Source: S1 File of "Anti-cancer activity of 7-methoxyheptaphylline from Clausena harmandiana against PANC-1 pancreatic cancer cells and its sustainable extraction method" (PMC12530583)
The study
The authors isolate 7-methoxyheptaphylline (7-MH), a carbazole alkaloid, from the root bark of Clausena harmandiana, test it on the human pancreatic cancer cell line PANC-1 in nutrient-rich and nutrient-deprived media, and develop an extraction method for it.

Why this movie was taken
It is the live-cell imaging part of the tests in nutrient-deprived medium (NDM), which is meant to mimic the poorly supplied tumour environment. Cells were grown in 35-mm dishes for 24 h, then put in NDM. Three panels side by side: left, untreated control (Ctrl); middle, 5 µM 7-MH; right, 10 µM 7-MH. Greyscale images from a CytoSMART Lux2 microscope inside a CO2 incubator; no fluorescent marker is described for the live imaging. Images were taken every 15 min for 24 h; the clock in each panel runs from 00:00 to 24:00 (h:min). Scale bar 50 µm.

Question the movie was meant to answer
How do the shape and condition of PANC-1 cells in nutrient-deprived medium compare over 24 h without 7-MH and with each of two concentrations?

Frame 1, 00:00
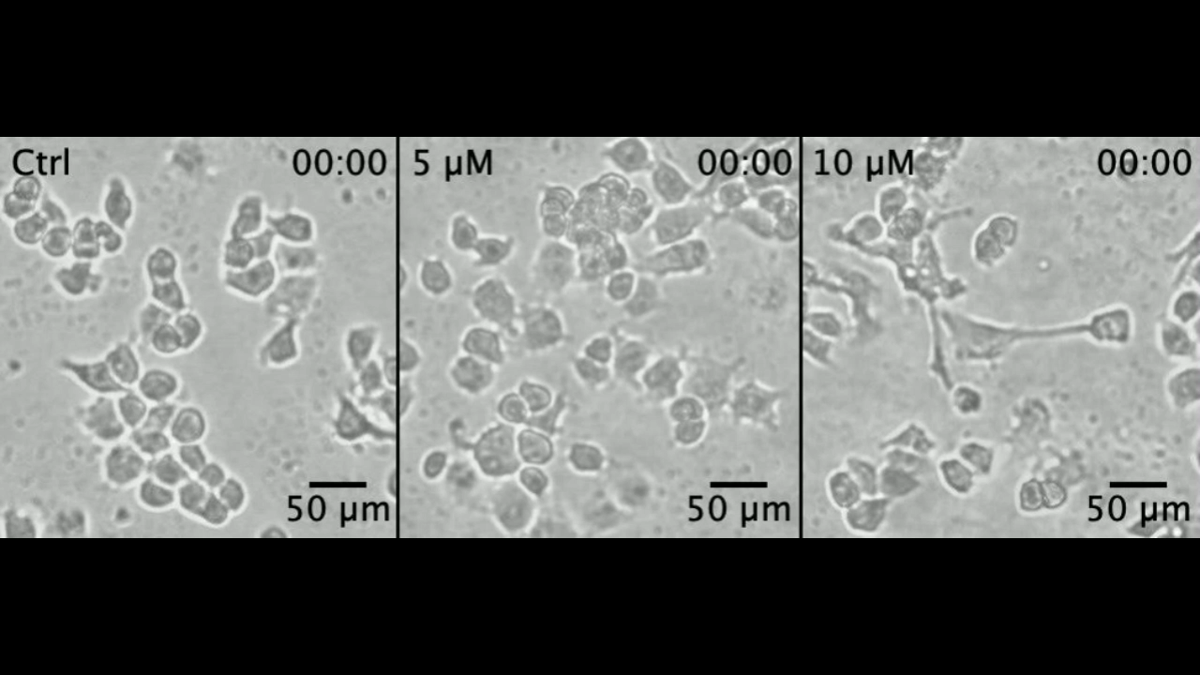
PANC-1 cells are human pancreatic ductal carcinoma cells that normally attach to the dish, spread on actin-supported edges and grow in cohesive islands. Nutrient-deprived medium withdraws the supplies that support ATP production and biosynthesis. In other work, PANC-1 tolerates such starvation unusually well for a day or so, with Akt signalling and autophagy implicated in this "austerity". The experiment asks whether 7-MH breaks that tolerance: if it does, treated cells should lose shape and integrity while starved controls hold theirs. Contrast here comes only from refraction, so the movie can show spreading, rounding, blebbing, swelling or lysis, but not signalling or which death pathway is used.

At the start, cells in all three dishes have mostly intact, smooth outlines and sit in small islands with neighbours pressed together. Many are compact or rounded, while others are angular or spiky, so adhesion is uneven; recent plating and the medium change are probable reasons. Beside the rounded cells, the 10 µM dish also holds stretched cells, one joined to its neighbours by a long, thin process, and the 5 µM dish has a tight clump of rounded cells. These differences exist at time zero, so they are probably not drug effects, and each field must be judged against its own start.

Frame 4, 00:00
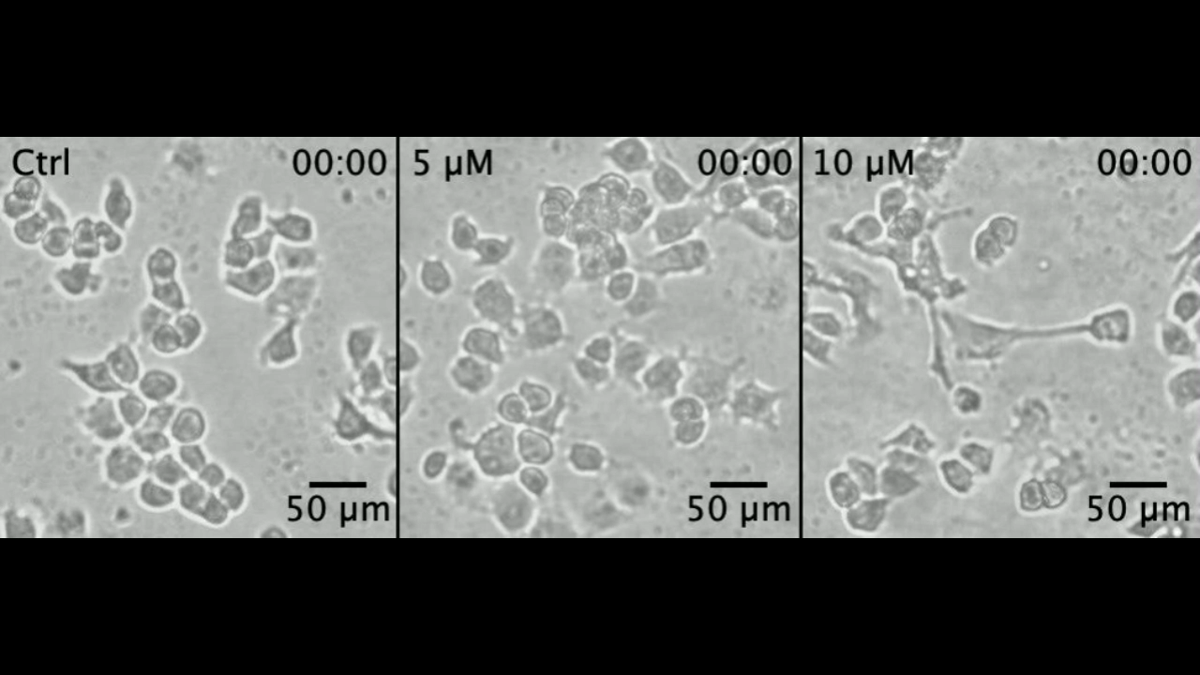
The PANC-1 cells have not changed in any of the three dishes, because no experimental time has passed: the clock still reads 00:00, so this is the same starting moment held on screen. The cells keep the same outlines, neighbours and contacts, including the rounded pair and spiky cells at 5 µM and the long process joining cells at 10 µM.

This stillness therefore says nothing about tolerance of starvation or about 7-MH. It should not be read as cells resisting the compound, nor as an absence of motility or membrane activity. The first real test comes when the clock advances, in 15-minute steps. These intervals are long enough to miss individual blebs, which in other cells typically grow and retract within a minute or two, but short enough to follow lasting rounding, swelling or loss of attachment.

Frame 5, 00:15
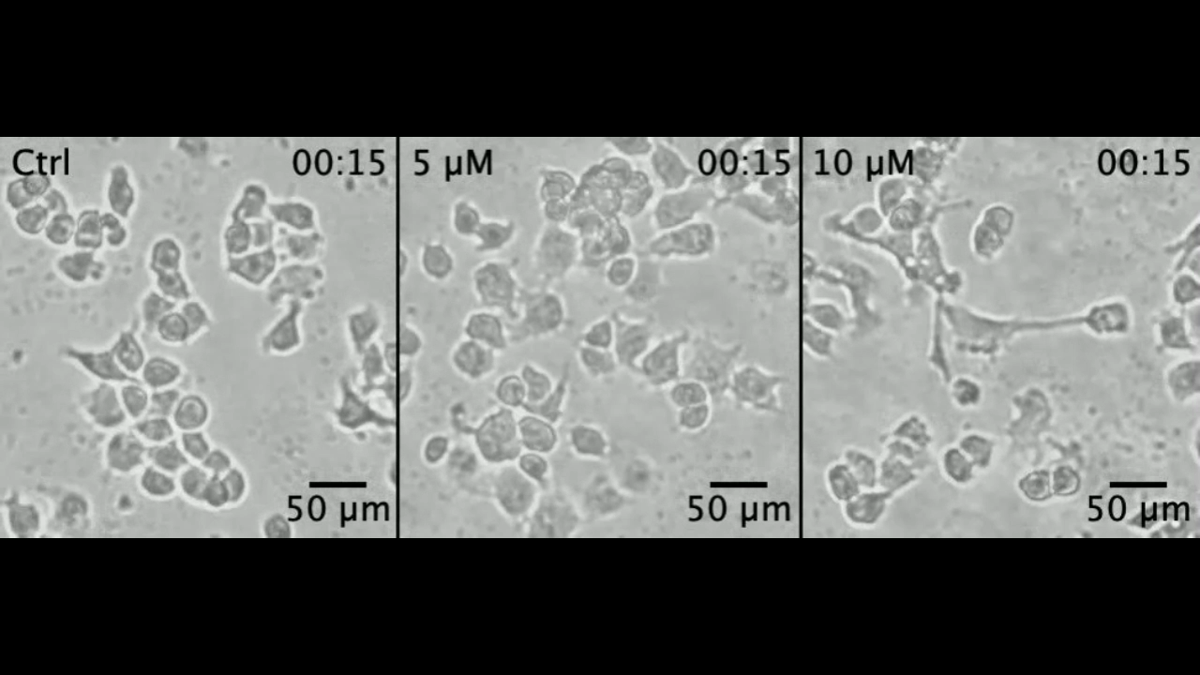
PANC-1 cells in all three dishes are actively reshaping their edges after the first 15 minutes, so they still have working actin and enough ATP to drive it. In the control, a pale, flattened cell below the upper island draws parts of its margin into dark knobs, probably the start of retraction, and its neighbours have shifted against one another without separating. At 5 µM, cells in the tight clump have rearranged, some spiky cells have smoother or broader edges, and one has drawn out a pointed corner beside its spread neighbour. In the lower cluster, a rounded cell now holds a dark band, possibly chromosomes gathering for division. At 10 µM, the thinly spread cell keeps its width while its free edge thickens into a dark, ruffled rim, and the long process linking the stretched cells persists.

Because the control remodels too, this is probably ordinary protrusion and retraction, perhaps with some adjustment to the new medium, rather than a response to 7-MH. No cell shows clear swelling, lysis or loss of attachment, so neither starvation nor the compound has visibly broken cell integrity yet.

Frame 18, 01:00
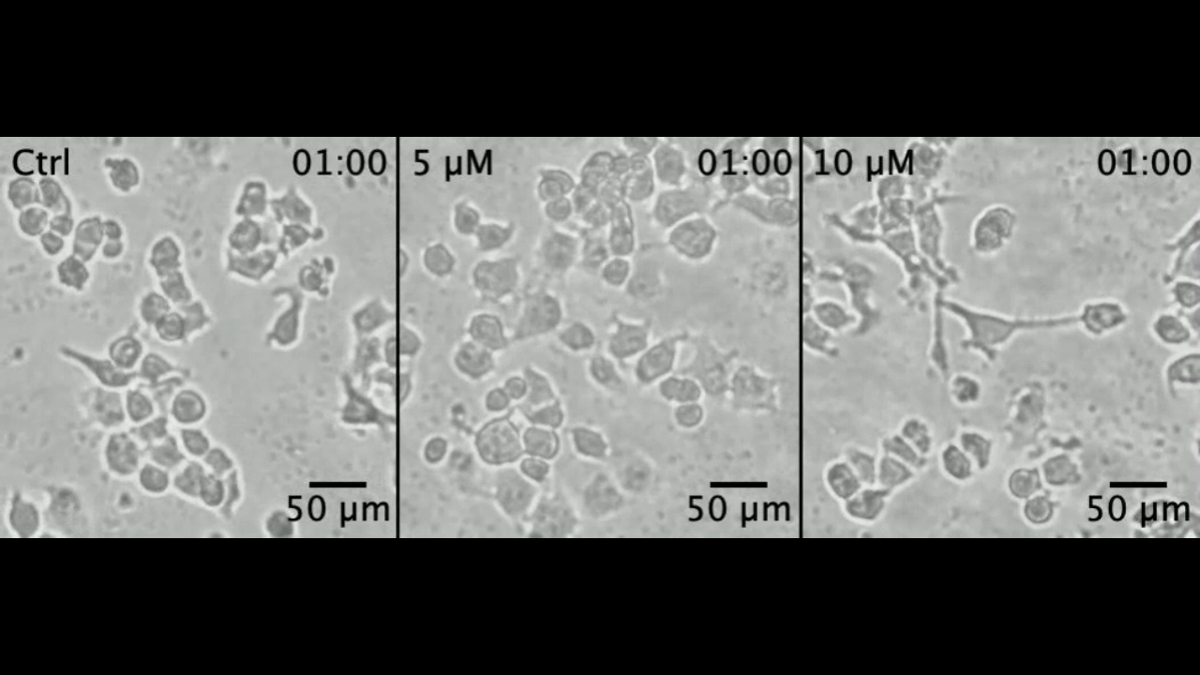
Some PANC-1 cells are now pulling in their edges, most strikingly in the untreated dish. The pale, flattened control cell below the upper island draws together within about 30 minutes into a small, lobed body, and its neighbour is left with a free, hooked process. A second pale cell in that island contracts into a dark, jagged shape, and a lone elongated cell rounds up. Actomyosin contraction with loss of substrate adhesion probably drives this. The lobes could be blebs on a dying cell, but one hour is too short to tell that from reversible retraction.

At 10 µM, the stretched cell also narrows, from a broad sheet to a triangular body, but keeps its long process. At 5 µM, one tapered cell becomes more compact. A rounded cell in the lower cluster divides: it shows a dark bar across its middle at 00:30, fitting chromosomes aligned at metaphase, and is two equal, smooth bodies by 00:45. In mid-field, another rounded cell is pinched into two, by division or blebbing.

Because controls retract too, the medium change or starvation is a likelier cause than 7-MH. Most cells remain intact, with no drug-specific damage visible.

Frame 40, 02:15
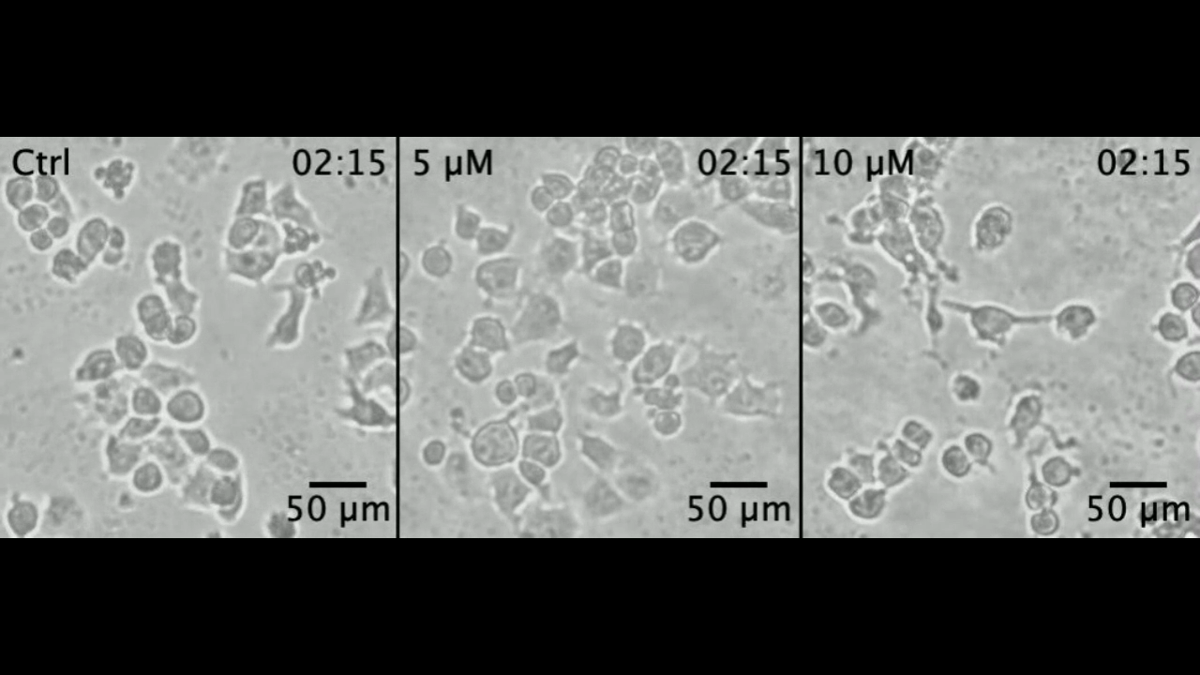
Starved PANC-1 cells are still shortening their processes, and a few now look fragmented, again without a clear dose pattern. At 10 µM, the stretched cell loses its hold on the upper island by about 02:00 and rounds from a triangle to an oval, while the process to its partner shortens from about 70 µm at the start to about 40 µm. The linking process is probably under actomyosin tension. A nearby tapered process also draws back, leaving a thin strand that is probably a retraction fibre. The pale cell below narrows into a thicker body.

Control cells do the same: a cell with a long spike pulls it in between 01:00 and 01:15. The lobed control cell has not re-spread in over an hour, and the lone cell above and one island member now look like clusters of small lobes, making apoptotic-type blebbing more likely. At 5 µM, the pinched mid-field cell breaks into a cluster of lobes from about 01:30, so even if it was dividing its products are probably dying. The two daughters in the lower cluster stay smooth.

Other cells stay spread, including a 5 µM cell that has broadened into a triangle. Damage is therefore still cell-by-cell, and cannot be assigned to 7-MH.

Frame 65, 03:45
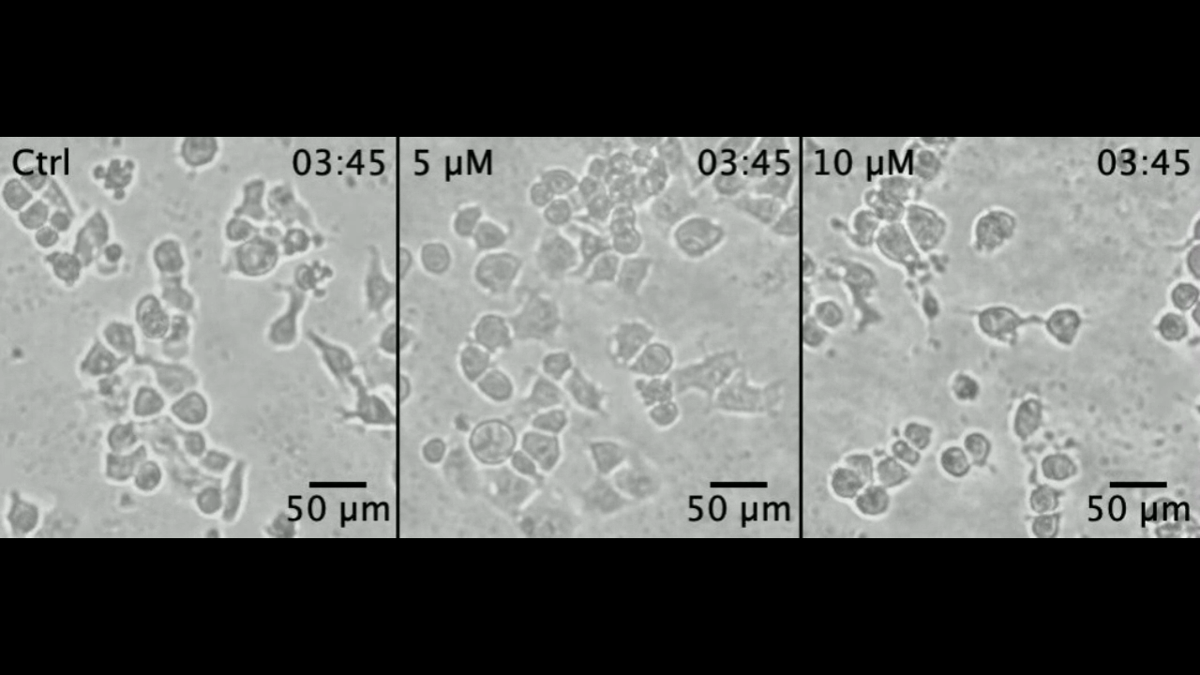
PANC-1 cells still have working motility, but they use it differently: some starved controls stretch out, whereas several 10 µM cells keep shortening. In the control, a cell near the right-hand island becomes a long spindle between 02:15 and 03:45, trailing a process to its neighbour. This needs adhesion and an active cytoskeleton, so tolerance of starvation holds there. The control's lobed bodies do not re-spread, consistent with cell death.

At 10 µM, the linked pair draws steadily closer as its process shortens and thickens. The ragged cell below smooths into an oval, while the strand beside it breaks into beads, probably a retraction fibre or torn process failing. This may be early loss of adhesion under 7-MH, but the pair was retracting from the start and too few cells are visible to be sure.

At 5 µM, the two lower-cluster daughters are replaced by one larger, ringed round cell between 02:15 and 02:30, smooth and oval by 03:45. They probably rejoined after incomplete separation, although one may have climbed onto the other. Beside them, a giant round cell about 40 µm across shows dark bars from 03:15 that form a three-armed figure by 03:30. This fits chromosomes on a tripolar spindle, which in other cancer cells follows centrosome errors or earlier failed division (PMC6721694).

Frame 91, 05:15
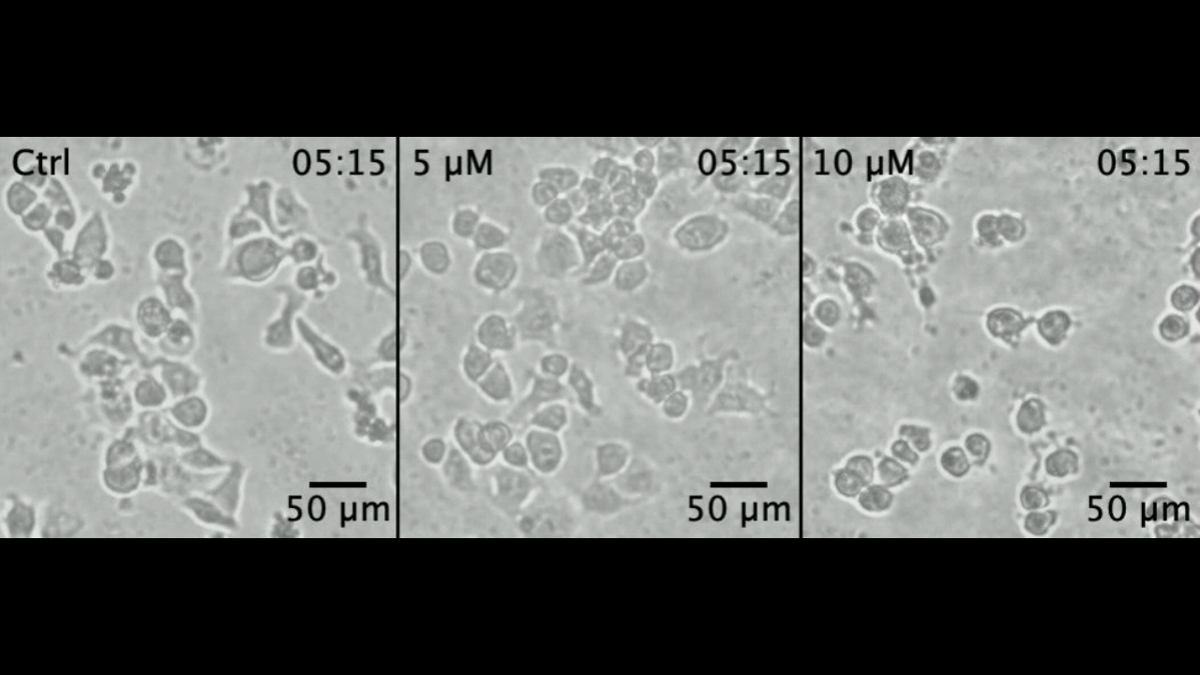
A starved control PANC-1 cell dies here without any 7-MH, while a giant cell at 5 µM divides three ways. The jagged control cell tethered to the spindle cell pulls in and rounds by 04:15, then breaks into a cluster of lobes between 04:45 and 05:15. This fast sequence fits apoptosis, with actomyosin contraction driving the blebbing, though shape alone cannot prove the pathway. Its spindle partner loses the link and shortens but stays smooth, and cells in the lower control island spread broader, so tolerance varies cell by cell.

At 5 µM, the giant round cell is cleaved into three smooth bodies between 04:00 and 04:45, which confirms a tripolar division rather than swelling. Chromosome separation and furrowing therefore still work here, although such a split probably shares the chromosomes unequally. By 05:15 the boundary between two of the bodies is fading. The cell had probably committed to division before the medium change.

At 10 µM, the linked pair nearly meets as its process shortens to about 12 µm, and most cells remain compact. A lone cell pair, two-lobed from the start, draws apart into two clearer rounded bodies, so this is probably not a division. Spreading like the control's is not evident, but lysis is not either.

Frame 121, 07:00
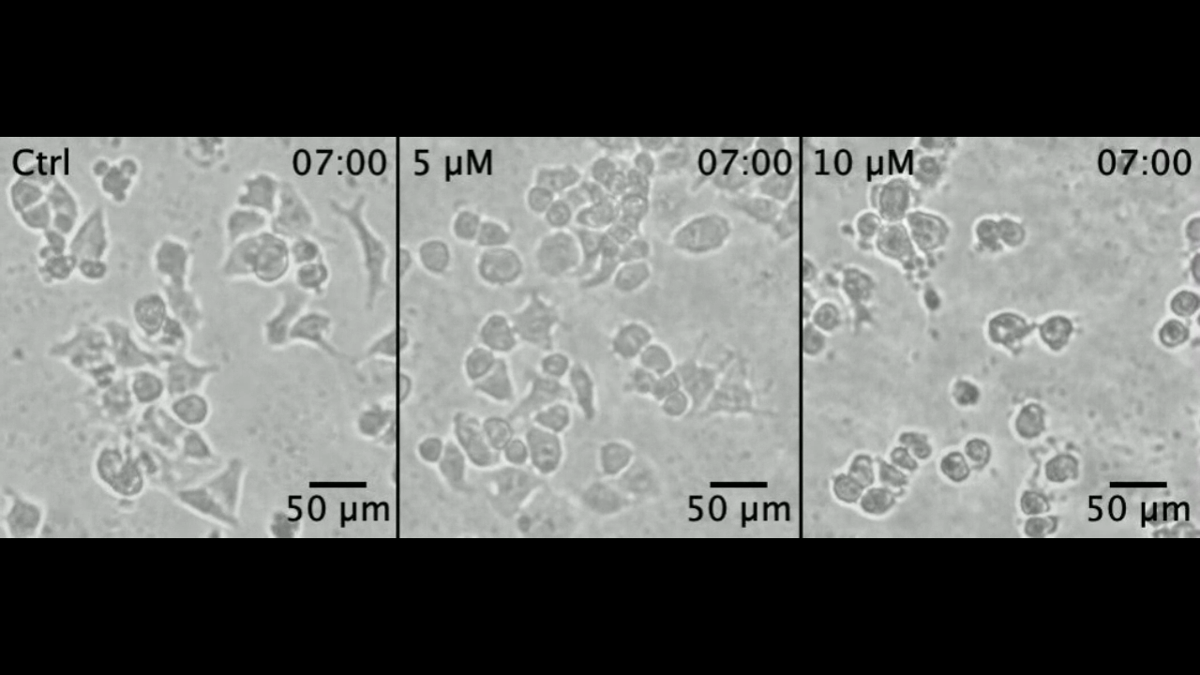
Starved control PANC-1 cells are now clearly spreading, while cells at 10 µM have become almost static. In the control's central island, a cell that had shrunk to a ragged body with a stub pushes out a broad, thin sheet by about 06:15, and a neighbour draws out a pointed corner. The spindle cell near the right-hand island sends a long process to a cell at its side from 06:15 and keeps it, while its body flattens against the hooked cell. Sheets like these need actin assembly and new adhesions, so many starved cells still have energy for both. The lobed bodies do not recover. In the right-hand island, a round, double-rimmed cell lies within or on a flattened neighbour. In breast carcinoma cells, glucose withdrawal promotes entry of one cell into another, called entosis (PMC9402552), but simple overlap is possible here.

At 5 µM, two of the three bodies from the tripolar division now form one long cell, so a furrow probably regressed. Some cells stay round in clumps, but others form star-shaped or finely spiked edges.

At 10 µM, the linked pair stops approaching and keeps its short bridge, and most neighbours stay compact. This is the first dose-like contrast, suggesting weakened protrusion or adhesion under 7-MH, though this field was already sparser. Lasting shape without lysis does not show whether these cells are dying.

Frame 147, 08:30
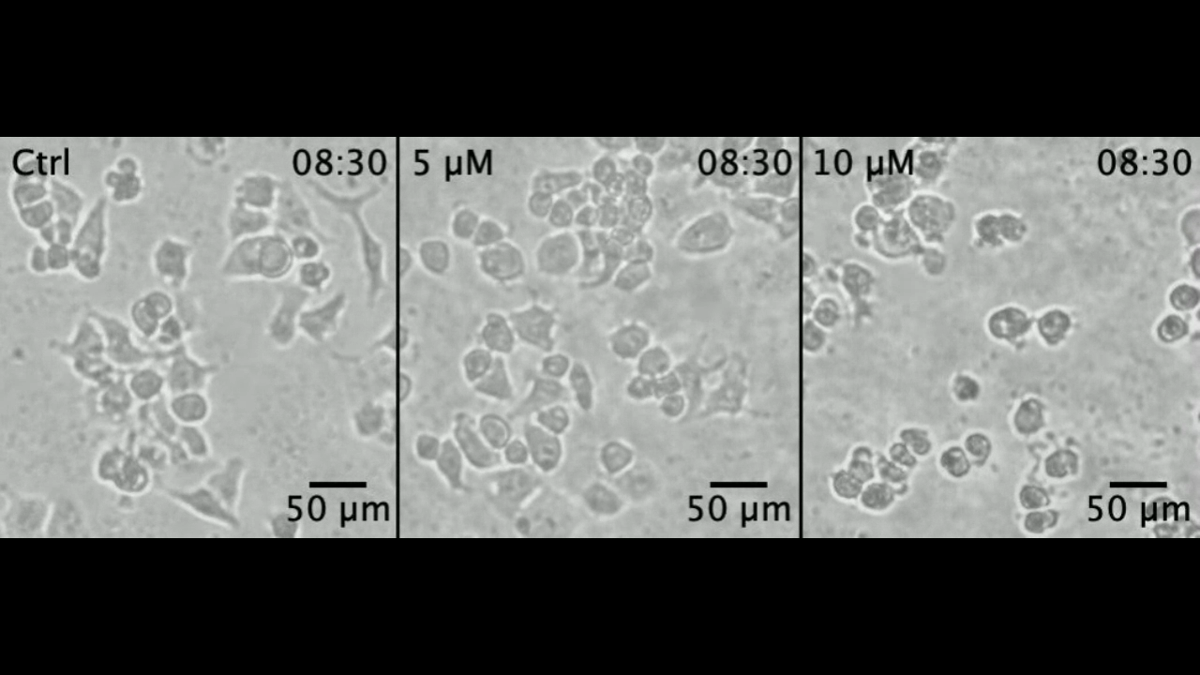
The 10 µM PANC-1 cells are not uniformly static, as I suggested at 07:00: one island is now reorganising and beginning to swell. A small dark body at the end of its beaded strand is drawn to the island between 07:30 and 08:00, becoming paler and broader as the strand collapses. Residual tension in a torn process could pull it in. The paling suggests water entry into a condensed fragment with a failing membrane, though re-flattening is possible. From 08:00 to 08:30 the island's lower cell lifts a wide, pale margin from coarse contents, its outer neighbour enlarges and turns coarse, and the upper cell loses its smooth outline, which fits early failure of volume control. At the edge of the field a smooth, round body also grows and pales. The linked pair and most other neighbours hardly change.

Starved controls keep remodelling: the spindle and hooked cells below the right-hand island part slightly, and the spindle loses its long process to the cell at its side, while the spindle cell above keeps a forked end. At 5 µM, the spiny cells draw in some points, but most cells stay intact. The damage at 10 µM is local, so a general loss of starvation tolerance is not yet shown.

